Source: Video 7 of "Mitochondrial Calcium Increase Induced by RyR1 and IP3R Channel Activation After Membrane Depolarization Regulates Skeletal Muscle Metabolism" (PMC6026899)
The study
The authors isolate single adult muscle fibers from the flexor digitorum brevis (a foot muscle) of C57BL6/J mice, depolarize the plasma membrane with high-potassium medium or electrical pulses, and study mitochondrial calcium, mitochondrial membrane potential and oxygen consumption.

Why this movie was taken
It is one of a pair recorded from fibers expressing CEPIA3mt (a mitochondrial calcium sensor, brighter when matrix calcium rises) and loaded with 20 nM TMRE (a dye, brighter when mitochondrial membrane potential is higher). One optical slice just below the fiber surface is shown in pseudo-color, from dark/purple (low) to yellow/white (high). File number and the magenta-yellow colors point to the CEPIA3mt calcium channel, but it is not certain that this is not the TMRE channel. The stimulus was high-potassium medium (65 mM); the methods give about 50 s of baseline before it. Contraction was blocked with BTS. One image per second for 300 s. No scale bar or clock is visible.

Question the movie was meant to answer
Does the mitochondrial signal near the fiber surface change after membrane depolarization, and if so when, where and in which direction?

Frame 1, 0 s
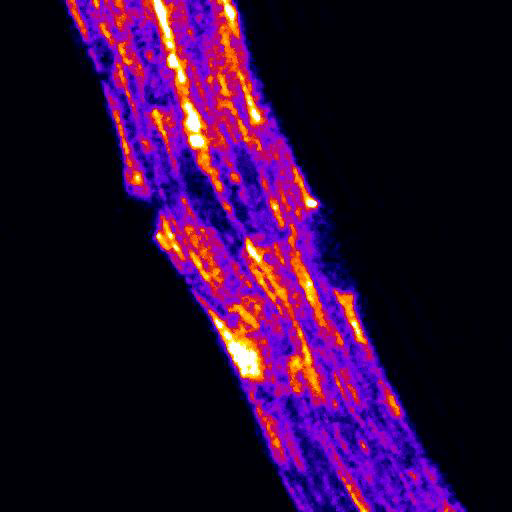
This is a single adult mouse foot-muscle fiber, one multinucleated cell sliced just beneath its plasma membrane. Its mitochondria lie between the myofibrils, near the triads where T-tubules meet the sarcoplasmic reticulum, and pool under the membrane, often around nuclei. In skeletal muscle, depolarization moves the Cav1.1 voltage sensors, which open RyR1 and release reticulum calcium. Some enters the matrix through the mitochondrial uniporter, driven by the inner-membrane potential, and stimulates oxidative metabolism. High potassium will depolarize the membrane steadily, while BTS blocks myosin, so calcium can be followed largely without shortening.

The fiber should now be in its unstimulated baseline. The signal is almost certainly CEPIA3mt, because the companion TMRE movie shows this same fiber, with its mitochondria in the same places. CEPIA3mt runs in strings along the fiber axis and collects in a few dense patches at the edge, as expected for mitochondrial columns and subsarcolemmal clusters; the dim ovals between them may be nuclei. These differences need not mean different resting calcium: a single-wavelength sensor also reports mitochondrial density and expression, and the saturated patches could hide a further rise. Midway along, both edges step and the strings break, so the fiber is kinked or locally damaged there, a possible source of uneven responses.

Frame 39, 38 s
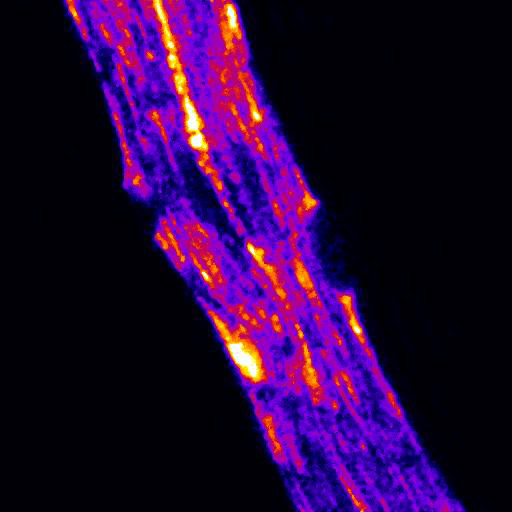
The fiber is still at rest, and its mitochondria show no sign of a stimulated calcium rise, which fits a high-potassium challenge not due until about 50 s. CEPIA3mt instead loses about 16% of its signal along the strings and edge clusters in the first 12 s and then stays level to within a few percent. A real fall in resting matrix calcium, as mitochondria extrude calcium through their sodium/calcium exchanger, is possible. A brief, self-limiting loss is at least as likely to be the sensor settling or bleaching under the laser; one wavelength cannot separate these. The companion TMRE signal of the same fiber stays level meanwhile, so a focal shift or a loss of inner-membrane potential is an unlikely cause.

The fiber outline and the kink hold still, so the fiber is not shortening and the damage, if that is what it is, is not visibly spreading. Any response should therefore be judged against this slightly lower, late baseline.

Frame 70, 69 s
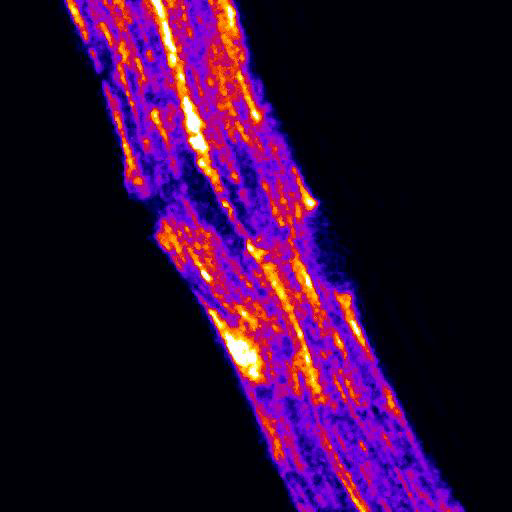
The mitochondria just beneath the membrane have begun to respond: matrix calcium is rising, as expected if high potassium arrived near the nominal 50 s or a few seconds earlier. CEPIA3mt leaves its baseline gently at about 42 to 45 s, is 10% above rest by 53 s and about 24% above by 69 s. The rise appears on both sides of the kink, in the strings, edge clusters and finer mitochondria between them, with no clear order, so it does not spread from the damaged site. The saturated patches can reveal little.

Depolarized Cav1.1 probably opened RyR1, and the uniporter is loading the matrix faster than calcium is extruded. The gradual climb suggests slow net accumulation, though gradual solution exchange could also shape it, and matrix alkalinization could brighten the sensor. The companion TMRE recording still holds its total dye, so the mitochondria probably keep most of the potential that drives uptake, although slightly more dye now lies between the strings. It also shows a mitochondria-poor bleb at the kink gaining a distinct rim, so the damaged membrane is probably lifting there. Elsewhere the outline barely moves, consistent with BTS blocking contraction.

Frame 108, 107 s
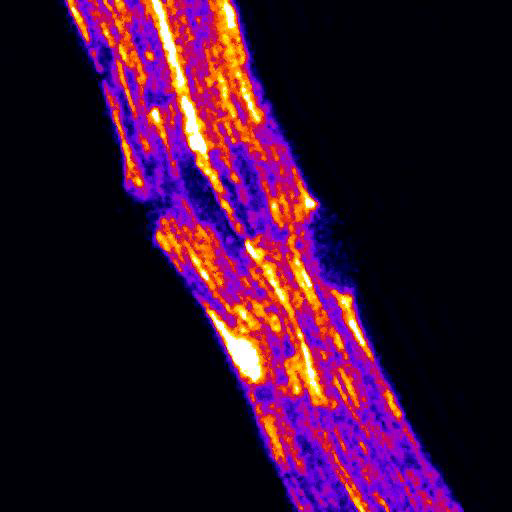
The mitochondria are still loading: matrix calcium keeps rising through 107 s, most of a minute after high potassium was due. CEPIA3mt climbs without pause from about 1.24 times rest at 69 s to 1.4 times at 90 s, then more slowly to nearly 1.5 times, and no wave or oscillation shows at this sampling. Strings and edge clusters on both sides of the kink gain together. The flank above the kink adds the most signal, but the dimmer lower end gains more in proportion to its resting signal, so it is not responding weakly. Rising saturation in the main string and largest edge cluster hides part of their gain.

In other work, release of reticulum calcium inactivates when the membrane stays depolarized, half of it near -57 mV (PMC8730720). A continuing rise therefore suggests that cytosolic calcium stays high enough for uniporter entry to outpace sodium/calcium-exchanger efflux, though it is not measured here. The companion TMRE signal starts to fall at about 95 s and is some 13% down by 107 s. Plasma-membrane depolarization alone lowers such dyes (PMC4942067), so this need not all be lost inner-membrane potential. The steady outline argues against shortening.

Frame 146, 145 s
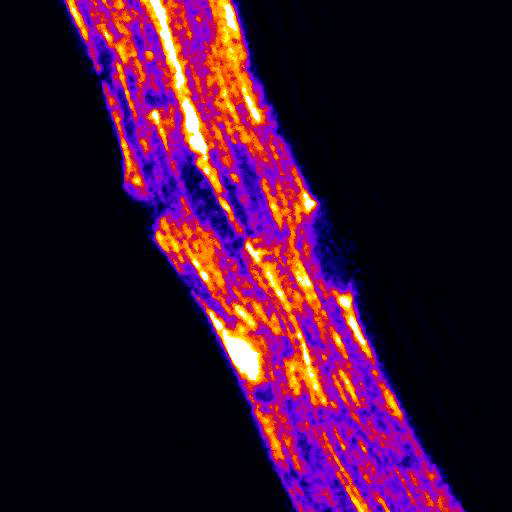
Matrix calcium reaches its peak in the mitochondria as a whole. CEPIA3mt gains only a few percent more, tops out at about 1.5 times rest near 125 to 131 s, and is flat or just beginning to sag by 145 s, about a minute and a half after high potassium was due. The dim lower end is the exception and still creeps upward. There is no step or wave, and several bright strings below the kink stay level or thin slightly, so a small focal shift may be redistributing some signal.

Uniporter entry is now probably balanced by sodium/calcium-exchanger efflux. Calcium release from the reticulum may be waning as Cav1.1 inactivates, and matrix phosphate can buffer incoming calcium; neither is measured here. The companion TMRE recording has lost about a third of its signal by 145 s. If part of that loss is inner-membrane depolarization, the driving force for uptake is also shrinking, which would help end the rise. Saturation hides any further gain in the main string and largest edge cluster, so the peak is judged from dimmer mitochondria. The kink and outline remain steady, so neither visible shortening nor spreading damage accompanies the sustained signal.

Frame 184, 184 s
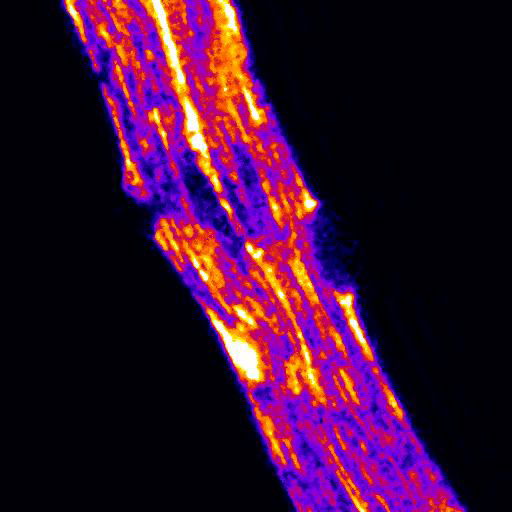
The mitochondria have stopped gaining and hold most of their raised matrix calcium more than two minutes after high potassium was due. CEPIA3mt sags slowly and evenly in time by about 3% from 145 to 184 s, with no step or wave. The flank above the kink, which had gained most signal, and the region below the kink dim by some 4 to 5%, while the lower end hardly changes. Calcium efflux slightly exceeding uptake, slow bleaching or a small focal shift could each explain a loss this small.

Sustained matrix calcium implies that uniporter entry continues at roughly the rate of efflux, or that both have become slow; the movie cannot separate these. The companion TMRE signal keeps falling and is down to about 43% of rest. Plasma-membrane depolarization should expel much of this dye, but some inner-membrane depolarization is likely too, so calcium is being held while the force that drives its entry may be weakening. No abrupt loss of either signal appears, as widespread permeability-transition opening would probably cause, so the mitochondria give no sign of sudden calcium overload failure. The saturated string and edge cluster could still conceal modest changes.

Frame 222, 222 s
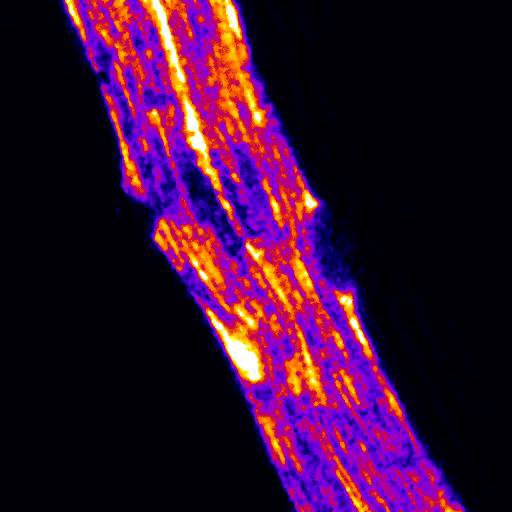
The mitochondria hold their plateau almost unchanged: matrix calcium is still well raised nearly three minutes after high potassium was due, with no clear recovery, second rise or wave. Strings and edge clusters on both sides of the kink keep most of their signal. CEPIA3mt continues its slow sag, losing another 3% or so between 184 and 222 s at about the same steady rate as before, and individual strings fluctuate around that trend.

So slow and constant a loss fits bleaching or a slight excess of efflux over uptake, and it is far from a return to rest. The companion TMRE signal has meanwhile dropped to about 30% of its resting level. The mitochondria thus keep their calcium while much of the dye leaves. Efflux may have become slow, or enough inner-membrane potential may remain to balance it, because high potassium also lowers the dye by depolarizing the plasma membrane. In other work, raised matrix calcium activates dehydrogenases and supports ATP production, but metabolism is not visible here. The saturated clusters remain uninformative.

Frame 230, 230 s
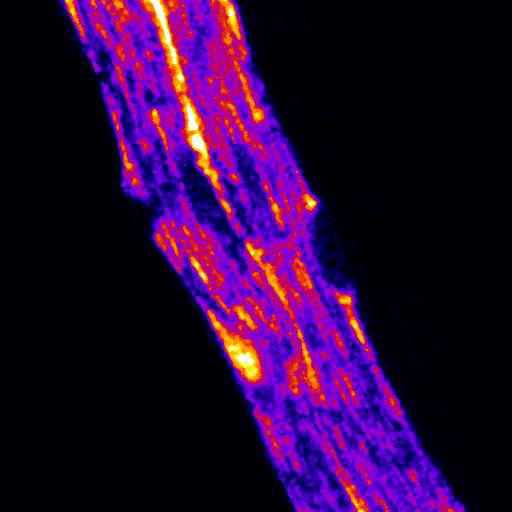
The mitochondria abruptly leave their plateau. CEPIA3mt holds through about 226 s, slips at 227 s and has lost about a quarter of its plateau level by 230 s, far faster than it rose. The fall sweeps inward: mitochondria along both flanks dim first, and those along the middle of the fiber follow about 2 s later, with the lower end slightly ahead of the upper. Strings, edge clusters and finer mitochondria all take part on both sides of the kink, and the largest edge cluster largely drops out of saturation.

Efflux has suddenly outpaced uptake, or matrix acidification is dimming the sensor. A front entering from both flanks suggests an agent reaching the fiber from the bath. The companion TMRE signal collapses in the same seconds and the same inward order, so the inner membrane is probably losing its remaining potential. An added uncoupler would do both, though none is documented; potassium washout should instead favor dye re-uptake. Spontaneous permeability-transition opening would more likely be patchy. A laser drop would dim the whole slice at once, bleaching is too slow, and the sharp strings and steady outline argue against defocus or contraction.

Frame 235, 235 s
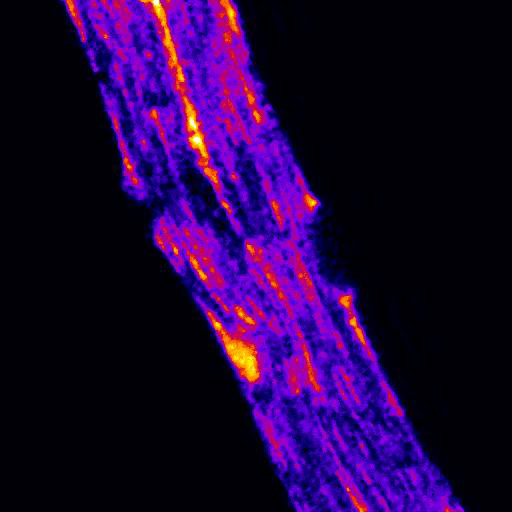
The mitochondria keep losing signal throughout the fiber, and at about 231 to 232 s CEPIA3mt drops below its pre-stimulus level, only 5 s after the fall began. By 235 s it is near 83% of rest, so this is more than recovery from the potassium response. The fine mitochondria between the strings lose much of their contrast, while the main string, now largely out of saturation, and the largest edge cluster dim but stay brightest, as expected where mitochondria are densest. Flanks and middle have now both fallen, on both sides of the kink.

Matrix calcium is probably still falling as uniporter entry drops below efflux, but going below rest suggests that matrix acidification is dimming the sensor too; mitochondrial CEPIA sensors respond to pH in other work (PMC7029041). The companion TMRE signal sinks to about a tenth of its resting level, so little inner-membrane potential can remain to drive uptake. This combination again fits an uncoupler better than potassium washout, which should simply stop Cav1.1-gated supply, but no addition is documented. The fixed outline and still-distinct strings argue against contraction or large defocus.

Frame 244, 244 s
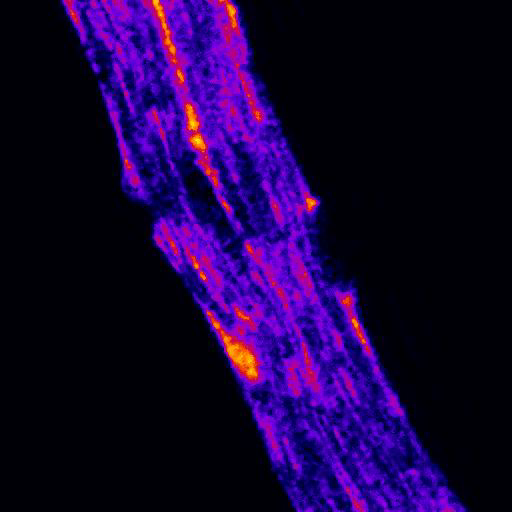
The mitochondria go on losing signal, more slowly than at the onset, with no recovery or wave. CEPIA3mt is at about two thirds of its resting level by 244 s. Strings, edge clusters and finer mitochondria dim on both sides of the kink, and the main string and largest edge cluster are now wholly out of saturation, though still brightest because mitochondria are densest there.

Efflux still exceeds uniporter entry, or the matrix is still acidifying. The plateau sagged by less than 0.1% per second, so ordinary bleaching can explain only a small part of this loss. An uncoupler would fit: by collapsing the inner-membrane potential it would stop uptake, release matrix calcium and acidify the matrix, but its addition remains undocumented. The companion TMRE signal is down to a few percent of rest, which supports a nearly complete loss of potential. Distinct strings and a steady outline show that the mitochondrial columns remain intact.

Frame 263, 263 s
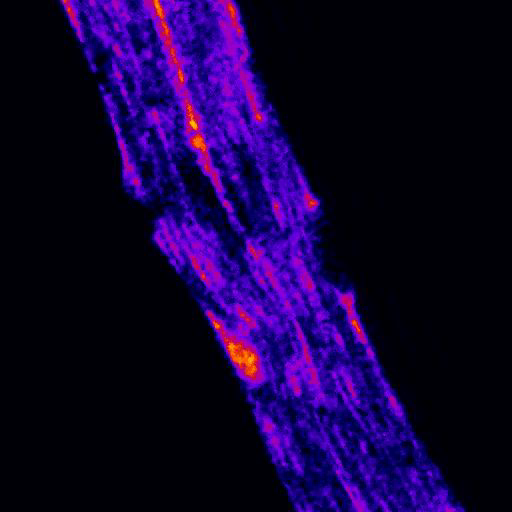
The mitochondria settle toward a low level and then start to slip again. From 244 s CEPIA3mt falls ever more slowly and almost levels off at about 59% of rest between 256 and 260 s; from about 262 s it turns downward once more. Until then strings and fine mitochondria dim modestly on both sides of the kink, and the main string and largest edge cluster lose more of their brightest signal.

The near-halt suggests that the first calcium loss or acidification had almost run its course. The companion TMRE signal even recovers very slightly before it too turns down near 262 s, so whatever begins now acts on both signals; a second addition, renewed mixing or a small focal shift are possible. GFP-based low-affinity mitochondrial CEPIAs bind calcium with dissociation constants of about 14.5 µM or more in other work (PMC7029041) and should be mostly calcium-free at rest. Calcium release alone could therefore hardly take the signal so far below baseline; matrix acidification, as with an uncoupler, would help explain it. The mitochondrial pattern persists more than 30 s into the fall, as expected of a protein retained in the matrix.

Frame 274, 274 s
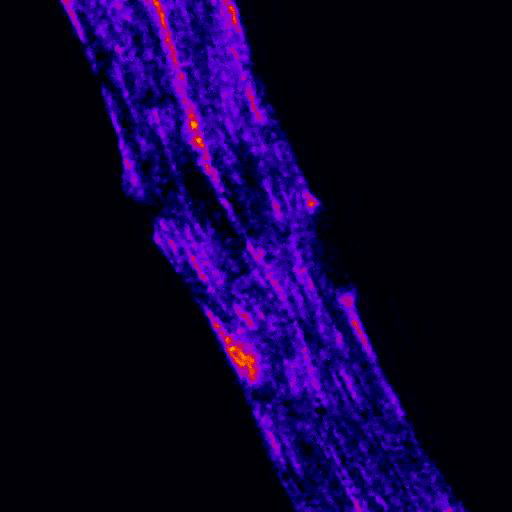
The mitochondria undergo a second, smaller drop. After the near-halt around 260 s, CEPIA3mt falls quickly for about 6 s and then more gently, reaching about 47% of rest by 274 s, roughly a fifth below the level of the pause. All parts of the slice fall within a few seconds of each other: the main string and largest edge cluster shrink to smaller bright cores, and finer mitochondria dim on both sides of the kink. There is no recovery.

A renewed fall after a pause is not what bleaching or the tail of a single process would give. The companion TMRE signal loses its slight recovery in the same seconds, so the inner membrane is probably driven to a still lower potential, with further matrix acidification or calcium loss. A second dose or fresh mixing of an uncoupler would fit, though none is documented. A small focal shift could contribute, but it would have to lower all regions together. The steady outline and intact columns still argue against contraction or gross mitochondrial disruption.

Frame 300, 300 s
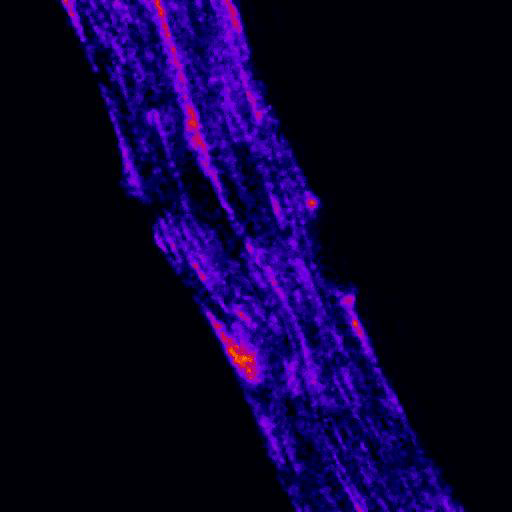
The mitochondria end the recording in a low, nearly steady state. From 274 to 300 s CEPIA3mt declines from about 47% to 41% of rest and almost stops falling in the last 10 s. The main string loses its last brightest points, the largest edge cluster dims slightly, and the finer mitochondria mostly flicker, with no recovery, wave or further step. This decline is several times faster than the slow sag of the plateau, so continued calcium loss or acidification, rather than bleaching alone, probably shapes it until it flattens. More than 70 s without rebound suggests that the cause of the fall persists, as a retained uncoupler would.

The system therefore shows a slow rise from shortly before 50 s, a peak near 130 s, a plateau that sags only slightly, an abrupt fall that swept in from both flanks at 227 s, and a second, smaller drop at 262 s. The rise fits depolarization-driven matrix calcium loading. The fall cannot be split between calcium and pH from this channel, but the companion TMRE signal, now almost gone, indicates that the inner-membrane potential was lost with it. Intact columns and a fixed outline still argue against contraction or gross disruption.

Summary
In this muscle fiber, depolarization should move Cav1.1 voltage sensors, open RyR1 and release reticulum calcium. Mitochondria take some up through the uniporter, driven by their inner-membrane potential, and extrude it mainly by sodium/calcium exchange. CEPIA3mt reports the balance; the companion movie shows TMRE in the same fiber.

At rest the mitochondria dimmed by about 16% within 12 s, then stayed level. From about 42-45 s, close to when high potassium was due, strings, edge clusters and finer mitochondria brightened on both sides of the kink. Matrix calcium climbed to a peak near 130 s, about 1.5 times the resting signal, then sagged by only some 6% to 226 s, as if uptake and efflux had nearly balanced.

At 227 s the signal began a rapid fall that swept from both flanks to the middle within about 2 s. It passed below rest at 231-232 s, nearly leveled by 260 s, dropped again from 262 s and ended at about 41% of rest. Calcium loss and matrix acidification could both contribute. The outline stayed steady, consistent with BTS blocking shortening.

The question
Yes, for the direction and timing in this fiber. The mitochondrial calcium signal near the surface rises from about 42-45 s (clear by 69 s), peaks near 130 s, stays up through 226 s, then falls to below rest and drops again from 262 s. The rise occurs wherever unsaturated mitochondria are visible, with no wave. The flank above the kink adds the most signal, but the dim lower end gains most in proportion, about 1.8 times against 1.5 times elsewhere.

The timing fits depolarization-driven calcium loading, but no stimulus mark or unstimulated control is shown. One surface slice cannot compare surface with core, and saturation hides part of the rise. The late fall probably reflects an undocumented addition.

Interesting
First, matrix calcium stays high while the companion TMRE signal falls from about 95 s to 30% of rest by 222 s. Plasma-membrane depolarization lowers TMRE by itself (PMC4942067), so the true loss of inner-membrane potential is uncertain; slow efflux or a modest remaining potential could hold the calcium. I am confident of the divergence, unsure of its cause. A plasma-membrane potential dye beside TMRE, with uniporter and sodium/calcium-exchanger inhibitors, would test it.

Second, the fall at 227 s enters from both flanks, in both signals, and goes below rest. An uncoupler diffusing in from the bath, collapsing the potential and acidifying the matrix, fits best; a laser drop, defocus or spontaneous permeability transition fits poorly. The step at 262 s may be a second dose or mixing. I am confident of the sweep, fairly confident of an external agent and unsure which. The addition log and a matrix pH sensor would settle it.

Third, the lower end responds more strongly in proportion than the rest. Lower sensor density, less saturation, the display's black level or real local differences in uptake could cause this; my confidence is low. Ratioing to a calcium-insensitive matrix marker in z-stacks of undamaged fibers would test it.

